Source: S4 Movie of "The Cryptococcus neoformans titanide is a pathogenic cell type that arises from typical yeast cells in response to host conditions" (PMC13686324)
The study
Under host-like conditions, cultures of this budding yeast become mixed, with typical cells (5–7 µm), large polyploid titan cells (>10 µm) and small oval cells (2–4 µm) that the authors call titanides. The authors characterise titanides and ask where they come from.

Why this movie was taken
It had been proposed that titanides are the offspring of titan cells. Cultures were induced for 48 hours, filtered to enrich for titan cells, loaded into microfluidic traps and imaged live. The chamber was perfused at 1 µl/min with PBS plus 10% heat-inactivated fetal calf serum, at 5% CO2. The caption gives the strain as H99; the main text suggests KN99. Grey is transmitted light. Cyan is not explained in the caption; it is probably calcofluor white, which stains cell wall chitin. Single panel. The printed clock runs from 00:00 to 14:00, probably hours:minutes, which would make frames about 15 min apart. Scale bar 5 µm as printed in the frames (the caption says 10 µm).

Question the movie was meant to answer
What do titan cells do over time in these conditions, and if they produce daughters, what are the size, shape and later behaviour of those daughters?

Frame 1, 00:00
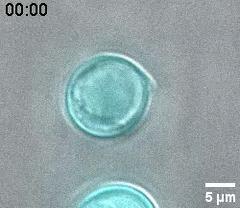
The subject is a titan cell of *Cryptococcus neoformans*, a yeast that has escaped its usual size limit. In other work, titan cells arise when cells replicate DNA without dividing, becoming polyploid while a thickened, chitin-rich wall, a dense capsule and usually one large vacuole develop. They can still bud: polarised secretion and local wall remodelling push out a daughter, a nucleus enters it, and a septum separates the two. Mother size therefore need not set daughter size, and the experiment asks whether these mothers make titanides, typical-sized cells or more titans under serum and CO2.

The central cell is about 14 µm across by the printed bar, well within the titan range, and a second large cell lies partly out of view. The wall forms a continuous rim, and the smooth round interior, with granular material pressed to one side, suggests a large vacuole crowding the cytoplasm outward. The marker, probably calcofluor bound to chitin, labels both cells, though signal across the cell body may come from wall above and below focus. Neither cell carries a clear bud. The central cell has a small pointed edge on one flank, which could be a very early bud, an old bud site or only refraction at the wall; later frames should decide.

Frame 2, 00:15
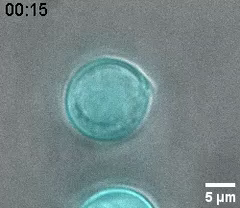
The central titan cell has not grown or released a daughter in these 15 minutes, but it probably has a specialised patch of wall on one flank. The small point seen earlier is still there after a slight focus change, and the labelled wall now appears to run out into it as a low peak. That makes refraction alone less likely. It could be a bud just emerging, where secretory vesicles are delivered to one spot and the wall is loosened enough for turgor to push it out, or a collar left by an earlier daughter. A bud should enlarge over the next frames, while a scar should stay the same size.

The large round compartment still fills most of the cell, with granular cytoplasm at its edge. Its changed contrast fits the focus shift, so it does not show vacuole remodelling. The neighbouring cell shows no bud in its visible part.

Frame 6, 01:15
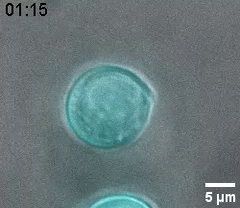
The central titan cell is reorganising its contents while its surface stays still. Granular cytoplasm that lay as a thin arc beneath the vacuole shifts from frame to frame and by 01:15 fills much of the side away from the peak, so the smooth round compartment looks smaller and sits nearer the peak. The wall stays similarly sharp and the peak keeps its place, so focus change or in-plane rotation is unlikely to explain all of this. The vacuole is probably moving or changing shape and letting cytoplasm flow around it, which shows the cell is active. A tilt or slight focal change could still exaggerate the apparent shrinkage.

The peak has not enlarged in an hour, and the cell remains about 14 µm across. A bud in steady growth should have expanded visibly, so an old bud collar now seems more likely, though a stalled or very slow bud site remains possible. No daughter has appeared on either cell.

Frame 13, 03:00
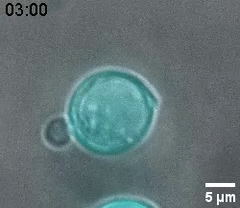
The titan cell has begun dividing, pushing out a daughter from the flank nearly opposite the peak. No bud is visible at 02:00. At 02:15 the wall outline is interrupted by a tiny bump, a small bud is clear at 02:30, and it enlarges at the same attachment site from roughly 2 to 4.5 µm by 03:00, so growth explains it better than a cell drifting in. The mother stays about 14.5 µm, so secretion and wall building are probably directed into the bud. Granular cytoplasm also gathers on the bud side from 02:30, with the smooth compartment lying away from it, though this fits organelle delivery without proving it.

The daughter's wall carries almost no marker while the mother's stays labelled. If the dye was applied before imaging, the bud wall is newly made rather than stretched maternal wall, making the label a tag of maternal wall.

The bud opens where the rim has been slightly better labelled than elsewhere since the start, by about a fifth, so this may be a site the titan has used before. The peak is hardly brighter than ordinary rim and takes no part, so its origin stays open. The daughter is round, at or just above titanide size, and still attached, so its final size is open.

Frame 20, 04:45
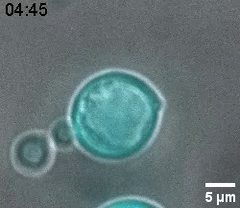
The titan cell finishes one daughter and almost at once starts another at the same place. The first bud rounds up to about 5-5.5 µm by 03:30 and is free by 04:00, so the septum has probably been completed and digested in between. It separates as a round cell of roughly 5.5 µm, in the typical range rather than the 2-4 µm oval titanide range, which settles the size left open earlier.

A hint of new bulging shows at the vacated site by 04:15, a clear bud by 04:30, and a 3-4 µm bud by 04:45, touching its older sibling. Successive buds are thus about two hours apart. The polarity and wall-loosening machinery probably stays at, or quickly returns to, that site; in other work *C. neoformans* preferentially buds again and again from the same place (PMC7957021). At 04:00 the empty site is a slightly angular, marker-bright patch, clearly brighter than the rest of the rim. The opposite peak lacks such a patch, so it does not look like a second chitin-rich collar.

Both daughters' walls remain weakly labelled, consistent with new synthesis. Granular cytoplasm now lies mostly away from the bud, weakening its link to bud delivery.

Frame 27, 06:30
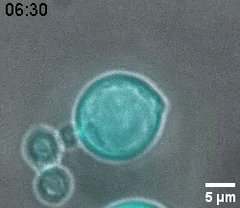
The titan cell keeps budding from one site while its first daughter begins dividing too. By 05:00, about an hour after it came free, that daughter shows a small bud, which reaches roughly 3 µm by 05:30. The daughter has therefore become a proliferating mother without first growing to titan size.

The titan's second daughter rounds up to about 5 µm by 05:30 and is free by 05:45, roughly 1.5 hours after it emerged. Only two smaller cells, each about 5 µm, are then distinct. They are probably the first and second daughters, now touching, with the first daughter's bud turned above or below one of them: a 3 µm bud could hardly have reached 5 µm in 15 minutes, and the lower cell looks mottled at 05:45, as if something overlaps it. The bright junction between the two is then more likely overlapping walls than a septum, although their identities cannot be traced securely.

A third titan bud appears by 06:15 and reaches nearly 3 µm by 06:30, confirming the roughly two-hour rhythm. Marker concentrates at its base, probably in a chitin-rich neck or collar from previous divisions. The mother's size shows no clear change, so growth probably still goes mainly into daughters.

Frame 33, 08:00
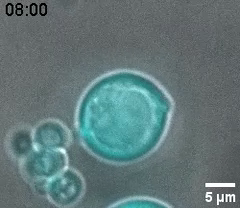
The titan cell completes a third daughter, again from the same site. The bud grows from about 3 µm to nearly 5 µm by 07:30 and is clear of the mother by 07:45. Release therefore comes about 1.5 hours after emergence, and the mother is still about 15 µm across. The daughter is round and close to typical size, with no sign of the small oval titanide form. The vacated site remains marker-bright, as expected if chitin-rich collar material stays with the mother; any new bulge there at 08:00 is too faint to call.

The smaller cells are also multiplying. A dark, slightly defocused bud appears beside the upper one at 07:00 and reaches roughly 3.5 µm by 07:30, probably its own daughter. A smaller profile beside the lower cell by 07:30 may be another bud. A narrow banded profile comes into view between the two older small cells at 06:45; it looks more like a small overlapping cell than a septum, and may be the first daughter's bud turned back into sight.

Granular cytoplasm returned to the bud side from about 07:00, so its link to budding remains unresolved.

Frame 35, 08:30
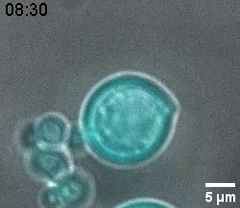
The titan cell has started a fourth daughter at the same site, keeping its rhythm of about two hours. A faint dark bulge lies at the marker-bright patch at 08:15, and by 08:30 a defocused bud, roughly 2.5-3 µm across, fills the gap between the mother and the nearest small cell. Its position over the collar and its growth favour a bud over a drifting neighbour, although it sits out of focus and its neck is not resolved. With the third daughter clear at 07:45, the mother has needed only about half an hour to begin again, so the polarity machinery is probably re-established quickly at the old site.

The smaller profile beside the lower small cell becomes distinct at 08:15 and reaches about 3-3.5 µm, with granular contents, by 08:30. This supports it being a bud, so the small cells continue to proliferate alongside the titan. The mother's internal texture changes with focus, so it gives no clear evidence of vacuole movement.

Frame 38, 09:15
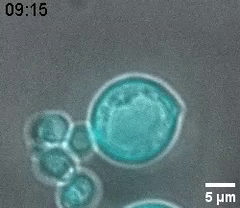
The titan cell puts its fourth daughter through the main growth phase, and the bud now has a clear outline. It enlarges from about 2.5-3 µm at 08:30 to roughly 4 µm by 09:15 and stays against the marker-bright collar, confirming it as a bud rather than a drifting neighbour. The gap between the mother and the upper small cell widens by somewhat under 1 µm, so turgor-driven bud growth is probably pushing them apart. The bud is still weakly labelled, and the mother is about 15 µm across.

Inside the mother, granular cytoplasm with dark inclusions gathers by 09:00, and at 09:15 it forms a crescent around a sharply bounded compartment about 9 µm wide, probably the vacuole. The crescent reaches the bud side but is thickest away from it, so it still does not show directed delivery.

The small bud beside the upper small cell slips mostly out of view by 09:00 and shows only as a dark crescent behind its neighbour at 09:15, so it has probably rotated behind rather than left. The profile beside the lower cell now overlaps that cell; release of either bud cannot be claimed.

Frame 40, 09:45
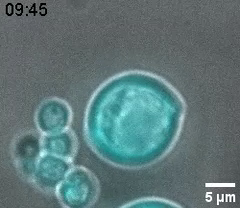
The titan cell releases its fourth daughter from the same flank, about 1.5 hours after that bud emerged. The bud is still pressed against the marker-bright site at 09:30, but by 09:45 open medium separates the mother from every small cell. Septum completion and digestion therefore probably preceded this abrupt release. The most likely daughter is the roundish cell, about 4-4.5 µm across, now between the upper and lower small cells, although the cluster rearranged between frames and its identity is uncertain. It lies at the border of titanide size, but is partly overlapped and lacks a clear oval outline.

The vacated site remains labelled, with no convincing new bud. A dark, defocused small cell becomes distinct behind the cluster; it is probably the bud that was half hidden behind the upper cell, swung into view, rather than one lost to flow.

The vacuole's edge looks lobed at 09:30, and granular cytoplasm lies toward the budding flank by 09:45, so internal rearrangement may be continuing, though changing focus contributes.

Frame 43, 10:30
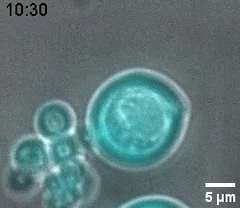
The titan cell appears to be starting a fifth daughter at the same site. At 10:00 its marker-bright patch stands slightly proud of the flank, but no bud is resolved. A faint dark bulge lies against it at 10:15, and a small defocused profile is clearer in the gap by 10:30. The previous bud showed about two hours earlier, so this fits the established rhythm. A neighbour slipping behind the mother remains possible until the profile enlarges.

The smaller cells stay together but rearrange sharply by 10:00, when a pair becomes distinct beside the main chain: one cell in focus, the other dark and out of focus. They may be mother and bud, but this shuffling prevents secure lineage tracing. The middle cell, probably the fourth daughter, remains about 4 µm across and looks squared off where neighbours press or overlap it, so its shape cannot identify it as a titanide.

Dark inclusions gather near the budding flank at 10:00, then give way to a bright-edged compartment; vacuole movement and focus change both probably contribute.

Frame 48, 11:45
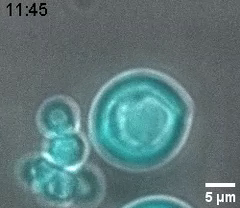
The titan cell carries its fifth daughter through growth and probably releases it, again from the collar site. The doubtful profile of 10:30 is a distinct, weakly labelled bud of about 3 µm by 11:00. By 11:30 it is about 4.5 µm long but only 3 µm wide, still against the mother and squeezed by the neighbouring cells. By 11:45 it is gone and a narrow strip of medium separates mother from cluster, so septum digestion probably ended in abrupt release, about 1.5 hours after emergence. The daughter cannot be identified afterward. It looked smaller and narrower than the first three, but pressure and defocus mean this cannot establish an oval titanide.

The middle small cell, probably the fourth daughter, loses its squared outline by 11:15 and is about 4.5 µm across at 11:30. At 11:45 it abruptly looks about 5 µm and is nearly a third brighter in the marker. Such a step is too sudden for growth; another cell, perhaps the newly released daughter, probably overlaps or has replaced it. Small dark profiles around its left neighbour at 11:15 may be buds, but reshuffling hides their attachments.

Granular cytoplasm lies on the mother's budding side from 11:15 to 11:30, and the vacuole looks rounder by 11:45; a link to budding remains unproven.

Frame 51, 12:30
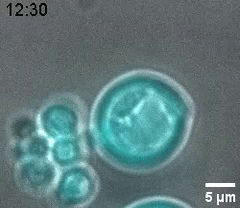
The titan cell is probably beginning a sixth daughter at the same collar site. No bud is clear at 12:00, but by 12:15 the marker-bright patch bulges slightly from the flank, and at 12:30 a small dark profile, roughly 1-2 µm across, lies against it. The fifth bud appeared about two hours earlier, so the rhythm seems to hold. Further growth must still rule out a neighbour slipping into the gap.

The small-cell cluster rearranges by 12:00 and now exposes more members, including typical-sized round cells of about 5-5.5 µm and smaller profiles of about 3-4 µm. The smaller ones are probably buds or recent offspring of the daughters, but their attachments and lineage are unresolved. The middle cell looks only about 4 µm wide and squared where neighbours press on it. A faint second outline forms around the upper cell, so another cell or bud probably lies behind it, out of focus.

The mother's vacuole boundary becomes notched by 12:30, with granular cytoplasm filling the indentation. It is probably reshaping, though focus may exaggerate this.

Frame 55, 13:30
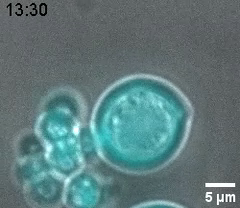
The titan cell is building a sixth daughter at the collar site. The small profile of 12:30 persists there, widens gradually, and by 13:30 is a weakly labelled bud about 3 µm across, filling the gap between mother and cluster. This makes a slipping neighbour unlikely. It is still against the mother, so its final size is open. The opposite peak remains unused after some 13 hours. The mother's outline now looks nearer 16 µm than the 14.5-15 µm of the early hours, but her labelled wall measures only about 15 µm and the focus has softened, so slight swelling is possible and substantial growth is not shown.

The middle small cell looks gradually larger, from about 4 to 5 µm by 13:15, perhaps growing toward typical size, although overlap distorts it. A dark, roughly 3 µm profile appears beside the lower cell at 12:45, perhaps a bud turned into view. The large defocused profile that emerges beyond the upper cell at 13:30 is probably the hidden cell whose faint outline has surrounded that cell since about 12:00, now slid partly out; it is too large to be a bud of one interval.

The vacuole's notch is gone by 12:45 and its outline is round again at 13:30, so the indentation was transient.

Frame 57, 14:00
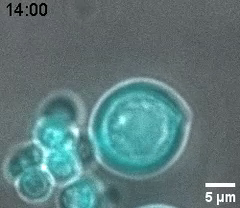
The titan cell probably releases its sixth daughter just as the movie ends. At 13:45 the bud is still against the marker-bright collar, about 4 µm long and 3 µm wide, squeezed between mother and cluster. By 14:00 it is darker, out of focus and about 1 µm farther along the mother's flank, and the band of marker that joined it to the collar has dropped sharply, as it did when each earlier daughter came free. A bud tilting on its neck could look similar, because the cluster holds it in place and no clear gap opens.

Among the smaller cells, a round member about 5-6 µm across becomes distinct by 13:45, next to a cell overlapped by a roughly 3 µm profile, probably a bud or recent offspring. Rearrangement revealed them, so their lineage is unknown.

Over 14 hours, this titan, about 15 µm across with at most slight enlargement, has started six buds at one site, roughly two hours apart. The first three daughters were round or nearly so and about 4.5-5.5 µm, and the first soon budded. The last three looked smaller and narrower while attached, but squeezing and defocus prevent calling them oval titanides. None grew into a titan, but this is one mother, with later daughters poorly traced and no measure of ploidy.

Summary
A *Cryptococcus* titan cell divides repeatedly by budding, releasing daughters far smaller than itself at a steady pace. The first bud shows at 02:15-02:30. Five more follow, at about 04:15, 06:15, 08:15, 10:15 and 12:15, all at one marker-bright site. Daughters come free at about 04:00, 05:45, 07:45, 09:45 and 11:45, some 1.5-1.75 hours after emerging, and the sixth probably at 14:00. Secretion and wall loosening probably restart at that site within about half an hour, and septum digestion probably frees each daughter. The first daughter buds by 05:00, and the small cells form a proliferating cluster by 08:30.

The mother is about 15 µm across. Her outline appears to widen from roughly 14.5 to nearly 16 µm, but her labelled wall measures 14.7 to about 15 µm and the focus softens, so slight growth is possible but not established.

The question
The movie answers partly. This titan repeatedly produces small daughters, and the best-resolved are round or nearly so and near typical size: the first about 5.5 µm, the second about 5 µm, the third nearly 5 µm. This agrees with earlier work, in which titans made disproportionately small, yeast-sized daughters (PMC5959070). The first daughter's budding at 05:00-05:30 shows that it behaves as a proliferating yeast. No daughter is clearly an oval titanide or becomes a titan. The fourth is borderline at 4-4.5 µm; the fifth and sixth looked about 4-4.5 by 3 µm while attached, but were squeezed and defocused, so their free shape is unknown. In a companion movie of the study, typical-sized mothers release oval daughters of about 3-4 µm. Profiles of 2-4 µm in this cluster may be immature buds. One mother cannot exclude titanide production by others.

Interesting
1. The titan reuses one bud site while the opposite peak stays unused for 14 hours. *C. neoformans* is known to bud preferentially from the same location (PMC7957021), so the titan appears to keep this habit. The site was already the best-labelled part of the rim at the start, suggesting earlier use, whereas the peak is hardly brighter than ordinary rim. The peak might be her birth scar; that is a guess. Tagged septins and three-dimensional scar staining would test it.

2. The last three buds look smaller and narrower than the first three. Daughter size may fall with successive divisions or crowding, or squeezing and defocus may create the trend. Confidence is low. Z-stacks of titans whose daughters are flushed away would separate these.

3. The mother's wall is much brighter than her young daughters at 04:45, suggesting that she keeps old wall and builds daughters from new. However, her own label rises by about a third over the movie, the bud site rises more, from about 1.2 to 1.5 times the rest of the rim, and the small cells brighten too. The marker is therefore not a simple fixed tag: dye still available, new chitin at the collar, dye transfer or focus could contribute. Pulse-chase with two wall dyes, plus unstained controls, would decide.

